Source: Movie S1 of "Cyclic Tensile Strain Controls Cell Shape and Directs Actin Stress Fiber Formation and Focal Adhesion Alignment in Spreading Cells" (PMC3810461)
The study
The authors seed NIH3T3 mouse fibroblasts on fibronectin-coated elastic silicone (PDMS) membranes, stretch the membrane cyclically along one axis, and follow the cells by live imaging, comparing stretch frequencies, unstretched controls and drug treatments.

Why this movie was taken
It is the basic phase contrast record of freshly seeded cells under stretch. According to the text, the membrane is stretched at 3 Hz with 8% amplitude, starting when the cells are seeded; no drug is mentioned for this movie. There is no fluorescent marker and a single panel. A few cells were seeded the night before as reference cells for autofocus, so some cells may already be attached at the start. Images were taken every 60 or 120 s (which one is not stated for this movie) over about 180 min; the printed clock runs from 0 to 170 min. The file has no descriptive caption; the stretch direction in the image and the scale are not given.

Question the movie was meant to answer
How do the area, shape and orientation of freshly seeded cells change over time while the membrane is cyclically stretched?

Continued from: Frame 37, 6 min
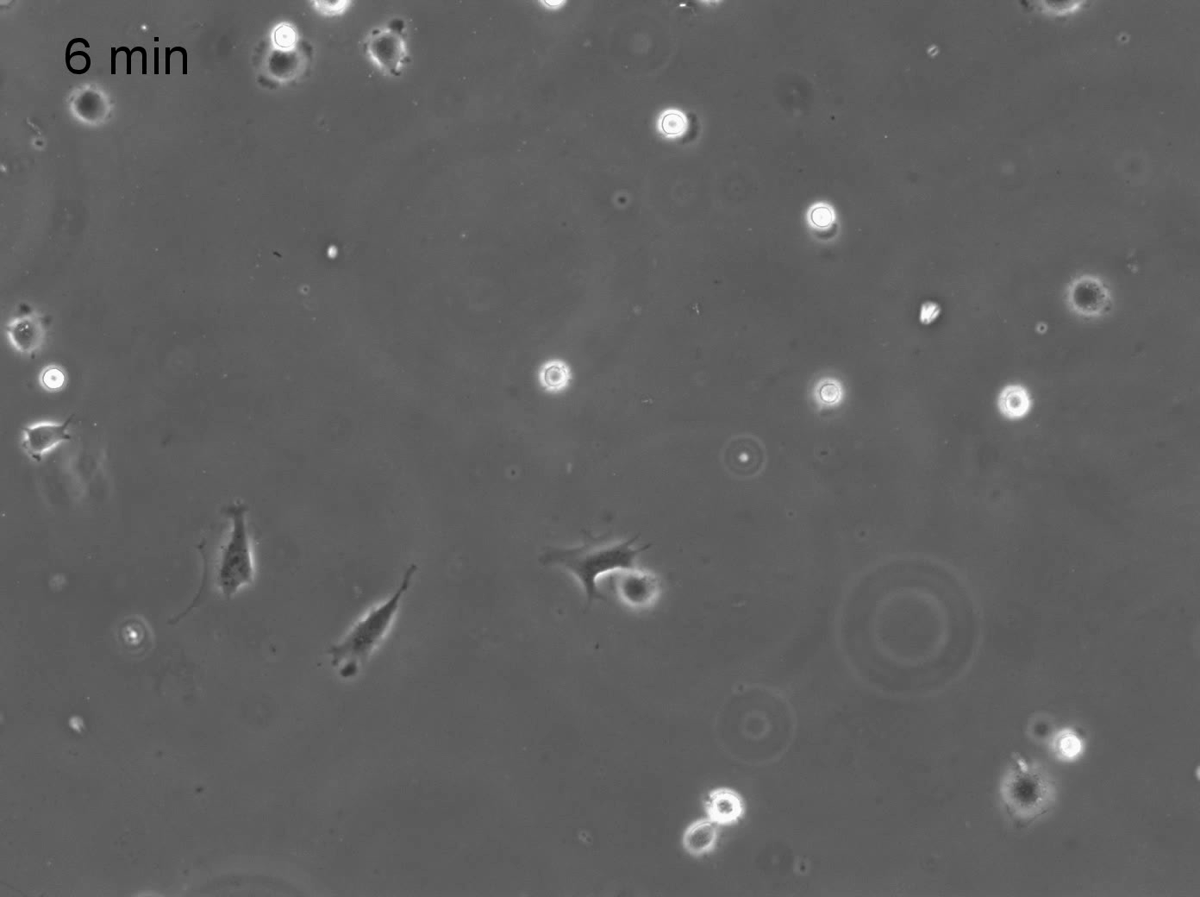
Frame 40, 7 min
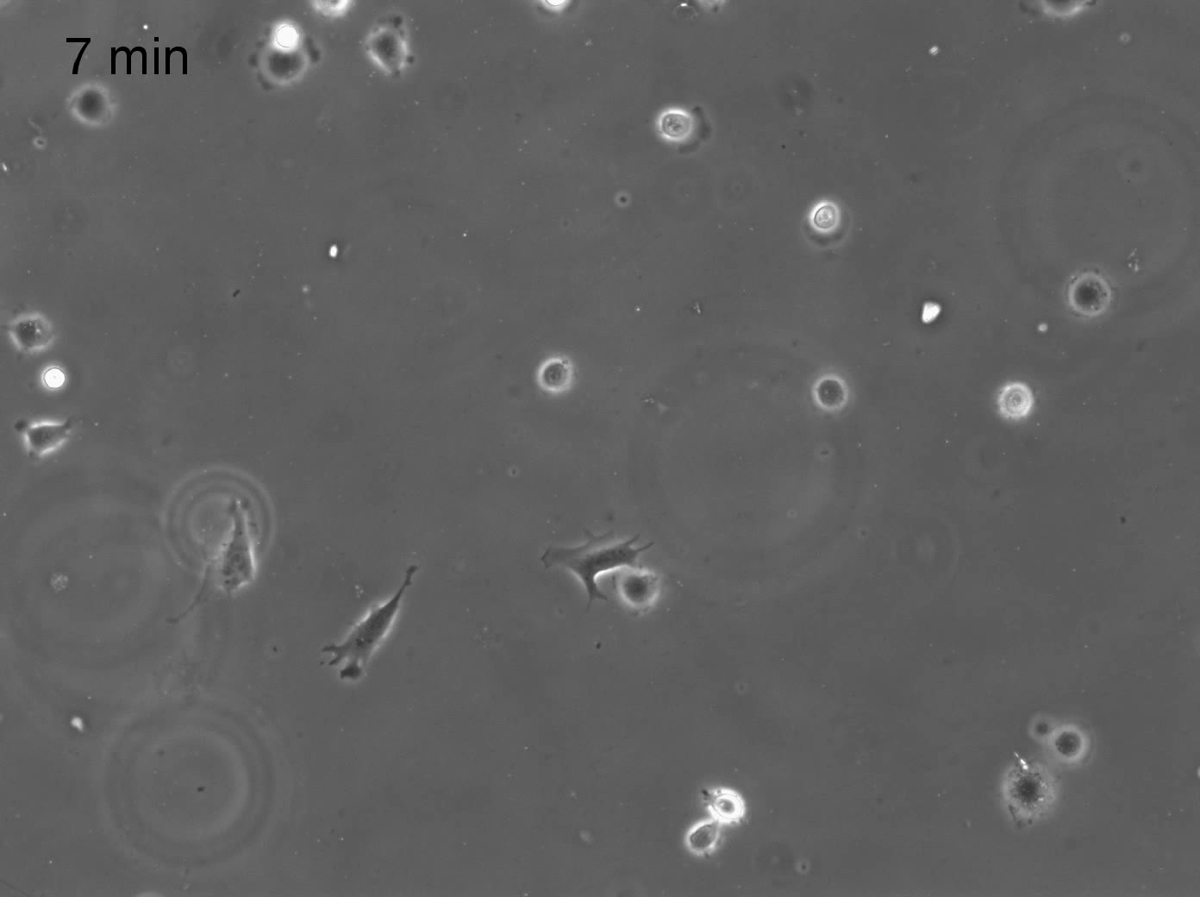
A wave of newcomers is now leaving the spherical state, probably as integrin bonds widen their contact with the fibronectin and actin protrusion starts to overcome cortical tension. The central sphere, the one right of centre and the one beside the large lower-right cell have gone from bright to dark-centred, and the two upper-middle spheres and the right-hand sphere are partly dulled. Focus moved closer to the membrane, but dulling continued after that shift, and the trio's middle cell stayed brilliant, so focus alone is an unlikely cause. Outlines have barely widened, so flattening is at an early stage. The sphere beside the large cell had slid earlier and now probably has firmer grip.

The upper-middle cells' dark crescents persist as broader, irregular fringes, favouring real protrusions. The trio's top cell has lost its distinct lobes and become more compact, suggesting that some early protrusions are transient. The spindle-shaped reference cell now extends several blunt fingers at its lower end, yet its axis has not turned.

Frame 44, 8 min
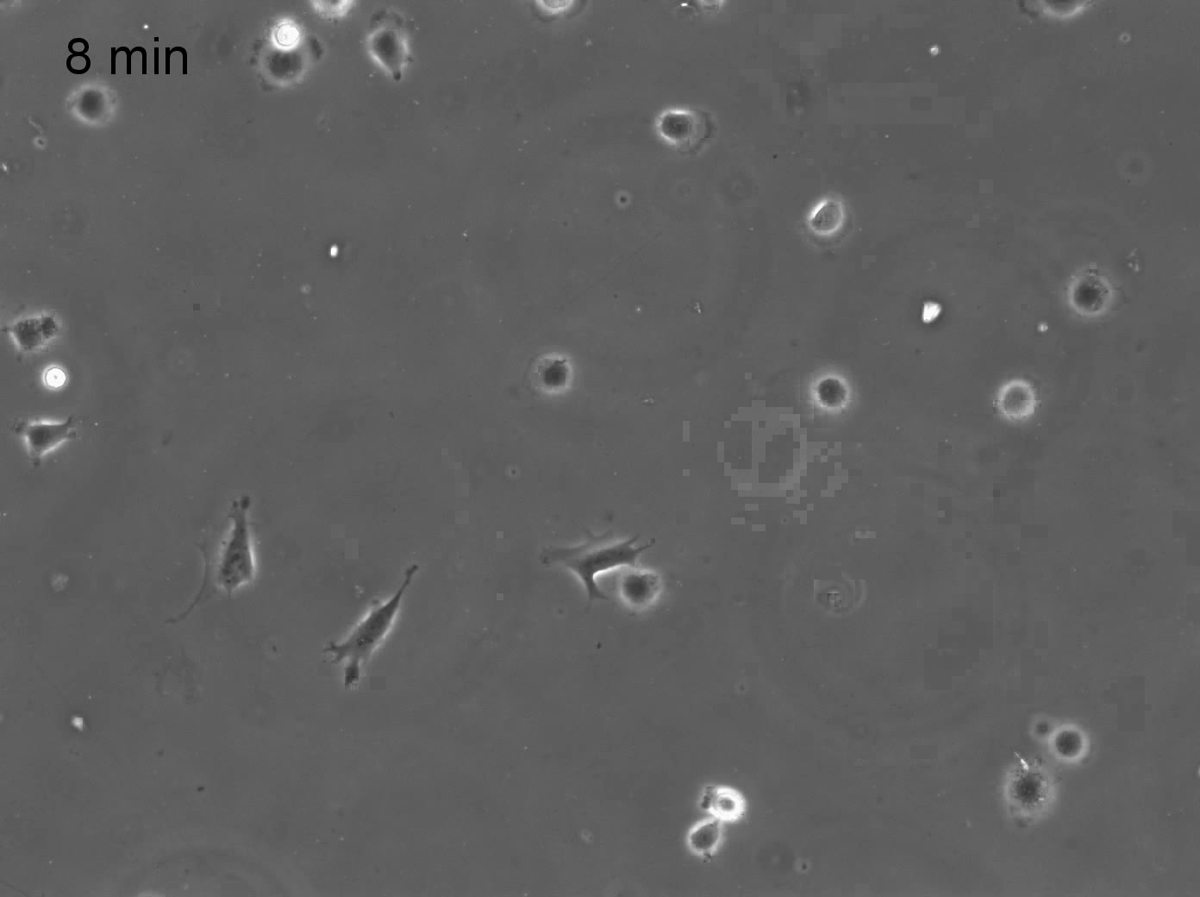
The early adherers are moving from thinning to pushing their edges outward, probably as actin polymerization builds on newly formed fibronectin contacts. The left of the two upper-middle cells now has a dark, flattened centre, and its one-sided fringe has become a smoother grey skirt, which strengthens the lamellipodium reading. Its neighbour has lost its round symmetry, and the central and right-hand cells keep dulling. The trio's top cell has become broad and angular again after its compact phase, so its protrusion is intermittent. The lowest has gained a clearer projection at its lower corner, suggesting another attachment site. An upper-left cell has drawn into a teardrop with a pointed end.

The trio's middle cell and the upper cell of the upper-left pair stay round, so spreading remains unsynchronized. The new points and fringes face different ways, giving no shared orientation. The spindle-shaped reference cell has lengthened one lower finger without turning. Most drifting cells seen as defocused rings have left without visibly settling.

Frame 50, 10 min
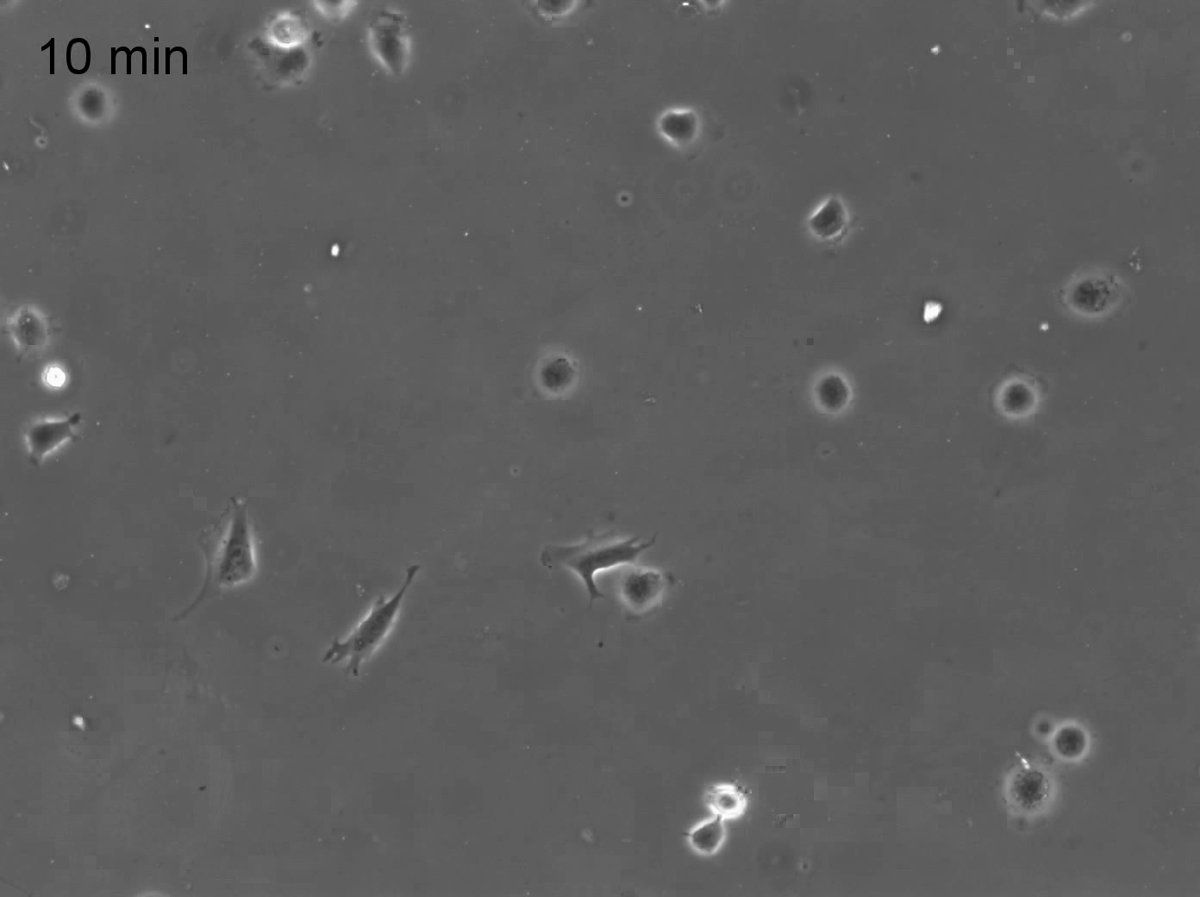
The early adherers are now widening their contact with the fibronectin, probably because actin protrusion is outpacing cortical tension at selected edges. The far-right cell shows this best: over successive images it has turned from a round body into a broader oval with a grainy interior and thin grey margin. The cell against the reference cell has also become angular, with a new projection on its free side. The right-hand sphere has darkened, and the upper cell of the upper-left pair has begun to dull, so both are probably flattening.

Elsewhere edges withdraw. The left upper-middle cell's skirt is no longer visible, so its lamellipodium was transient or is now hard to resolve. The trio's top cell is compact again, and its lowest cell has lost a left-hand projection while keeping an opposite one, perhaps an early asymmetry in anchorage. The trio's middle cell remains bright and round.

The spindle-shaped reference cell has shortened its lower finger without turning. The far-right oval alone cannot indicate a stretch response.

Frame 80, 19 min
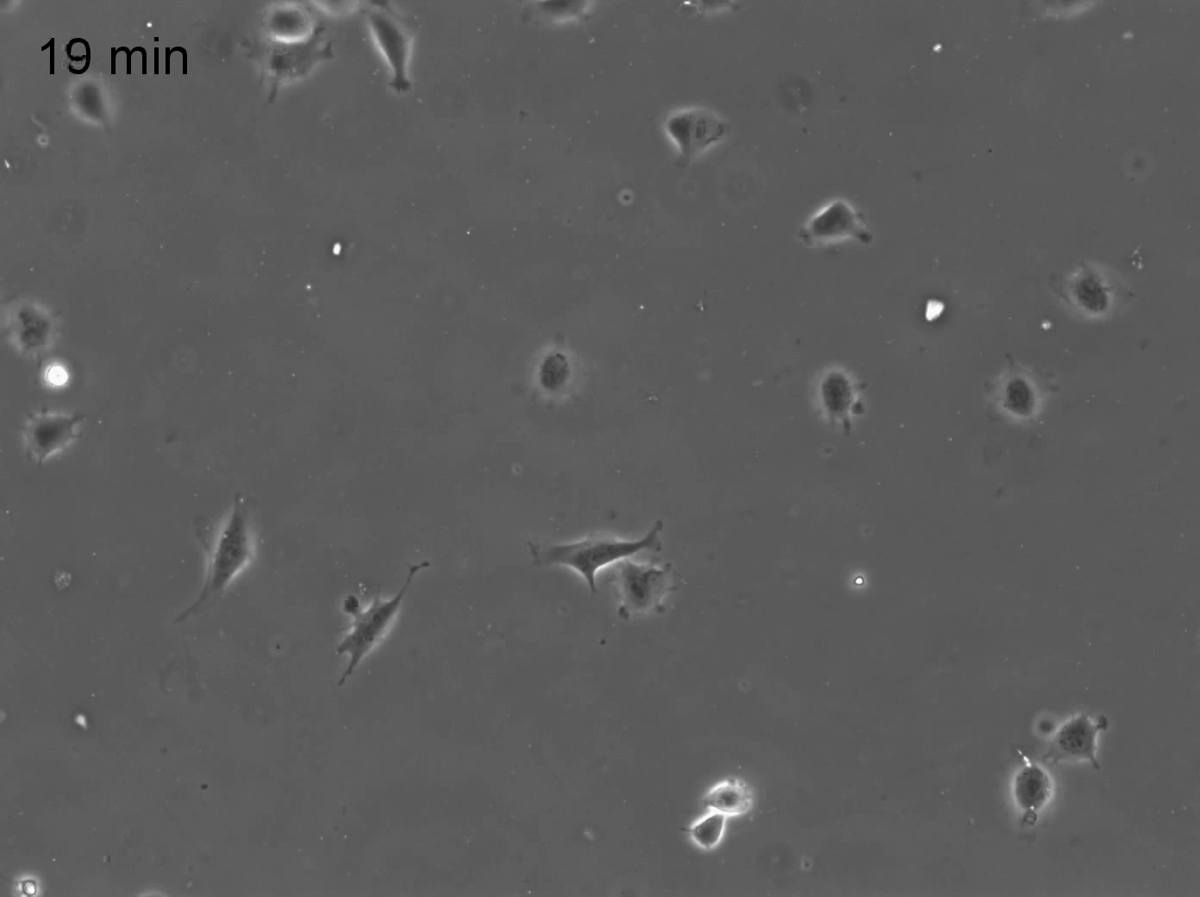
Spreading is now breaking symmetry: newcomers extend a few persistent edges instead of widening evenly, probably because actin protrusion lasts longest where integrin contacts hold. The left upper-middle cell has fanned into a thin triangle, its neighbour has gained two spread corners, and an upper-left cell has lengthened to end in a broad foot. The cell beside the large lower-right one has sent out projections with dark tips, while the cell touching the reference cell has built a thin, spiky skirt.

Others stay compact. The large lower-right cell has narrowed into an oval and lost much of its fringe, so its early flattening did not mean steady spreading. The upper cell of the bottom pair repeatedly made dark lobes on different sides, probably blebs or weakly anchored protrusions.

Three compact cells are now elongated roughly parallel, but the spreading cells point various ways. The reference cells remodelled their ends and became more spindle-like without clearly converging on one axis.

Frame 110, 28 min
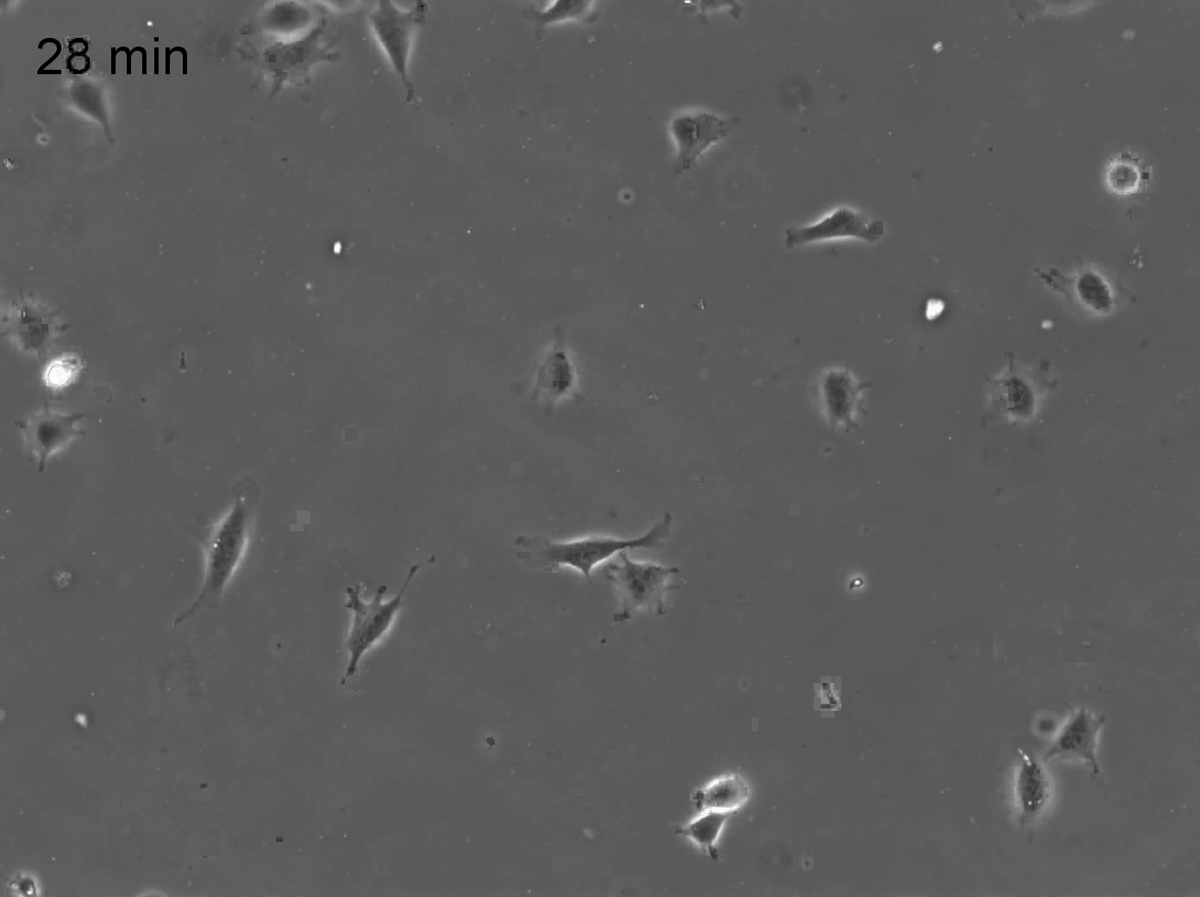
The early adherers are turning scattered protrusions into discrete poles, probably because myosin II pulls the edge inward between sites where integrin adhesions hold. The right upper-middle cell has stretched into a slender body between two broad feet, and the cell touching the reference cell has traded its continuous skirt for a star shape with hollowed edges. An upper-left cell has narrowed its broad foot into a tail while its opposite end widened, so its front may be switching. The central cell has finally pushed out a thin skirt and upper point, whereas the large lower-right cell stays a compact oval.

Delivery continues: two bright spheres came and went, but one above the far-right cell stayed put for several minutes, then darkened centrally and gained marginal lobes, so it is probably attaching.

The spindle-shaped reference cell has begun to turn. A new dark foot planted below its body swung the body from roughly 50° to over 60° from the stretch axis, while its old upper process stayed behind as a thin side arm. The other two branched or broadened their ends in place. Newcomers now have clearer long axes, but the right upper-middle cell lies along the stretch axis while others stand across it, so no common orientation has formed.

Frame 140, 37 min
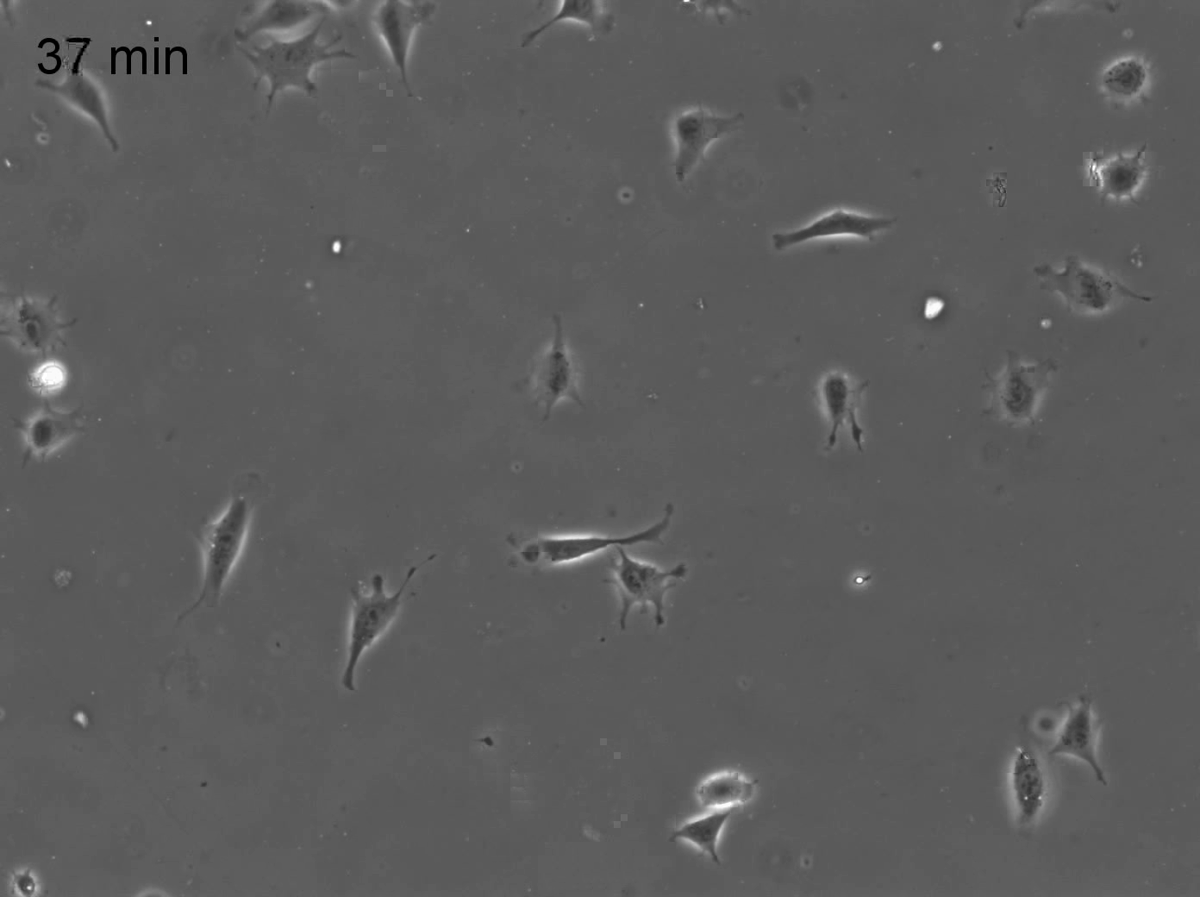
The early adherers are strengthening their poles while the edges between them draw in, consistent with contraction between longer-lasting adhesions. The cell right of centre has changed from a stubby oval by sending two dark-tipped legs out on the same side. The central cell has lengthened its upper point and gained lower ones, and the far-right cell has spread between a broad foot and a new thin tail. The right upper-middle cell has grown longer while its broad feet narrowed.

The newcomer above the far-right cell is now dull and spiny, supporting attachment. Another arrived above it and lost its brightness within a few minutes, so cells seeded together start on different schedules. The trio's middle cell remains spherical, and its lowest neighbour has regained a more compact body.

The spindle-shaped reference cell has reduced its side fingers, lengthened its lower foot and settled at about 70° to the stretch axis; the central one lost its lower spur without turning. Individual long axes are clearer: the central cell and the one right of centre stand across the stretch axis, while the right upper-middle and central reference cells lie along it. No common orientation has emerged across the field.

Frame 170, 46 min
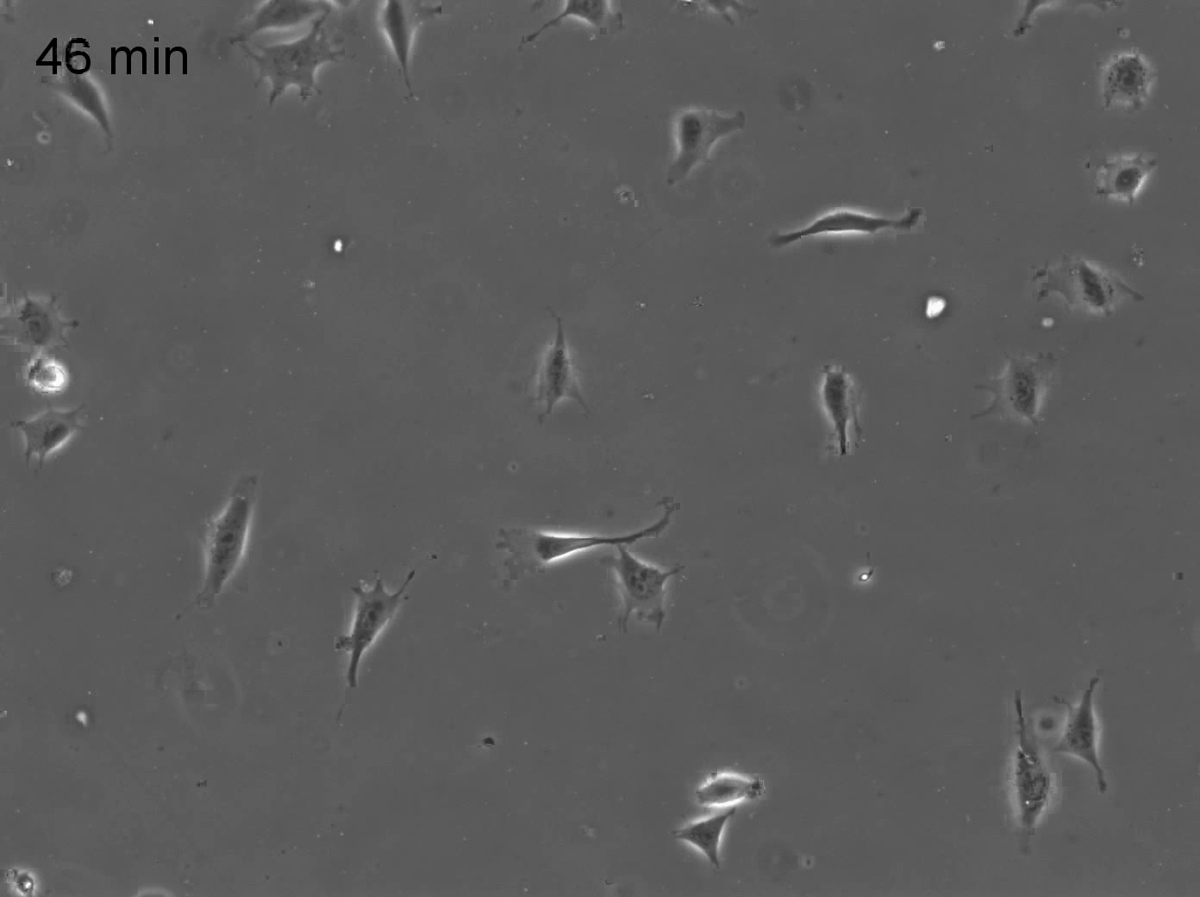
The long-compact newcomers are now becoming bipolar, probably as adhesion and actin protrusion concentrate at opposite ends while myosin II narrows the flanks. The large lower-right cell finally leaves its oval state: it first extended an upper process, then tapered below, forming a spindle within minutes. Its neighbour lengthened an upper arm beside it. The cell right of centre drew its two legs together into one main tail, so its side-by-side poles were transient.

Established poles also turn over. One left-hand reference cell's lower foot collapsed to a thin strand, suggesting adhesion release, before a side lobe appeared. The other lost its thin tail, while the central one fanned its narrow end into a thin lamella.

The trio's middle cell has dulled partly, perhaps starting to attach. A first population bias is appearing: edges across the field, which had shown no preferred direction until about 33 min, now lean perpendicular to the stretch axis, and the new lower-right spindles stand across it. This arises mostly through local extension and pole selection. The right upper-middle and central reference cells still lie along the stretch axis, so alignment is incomplete.

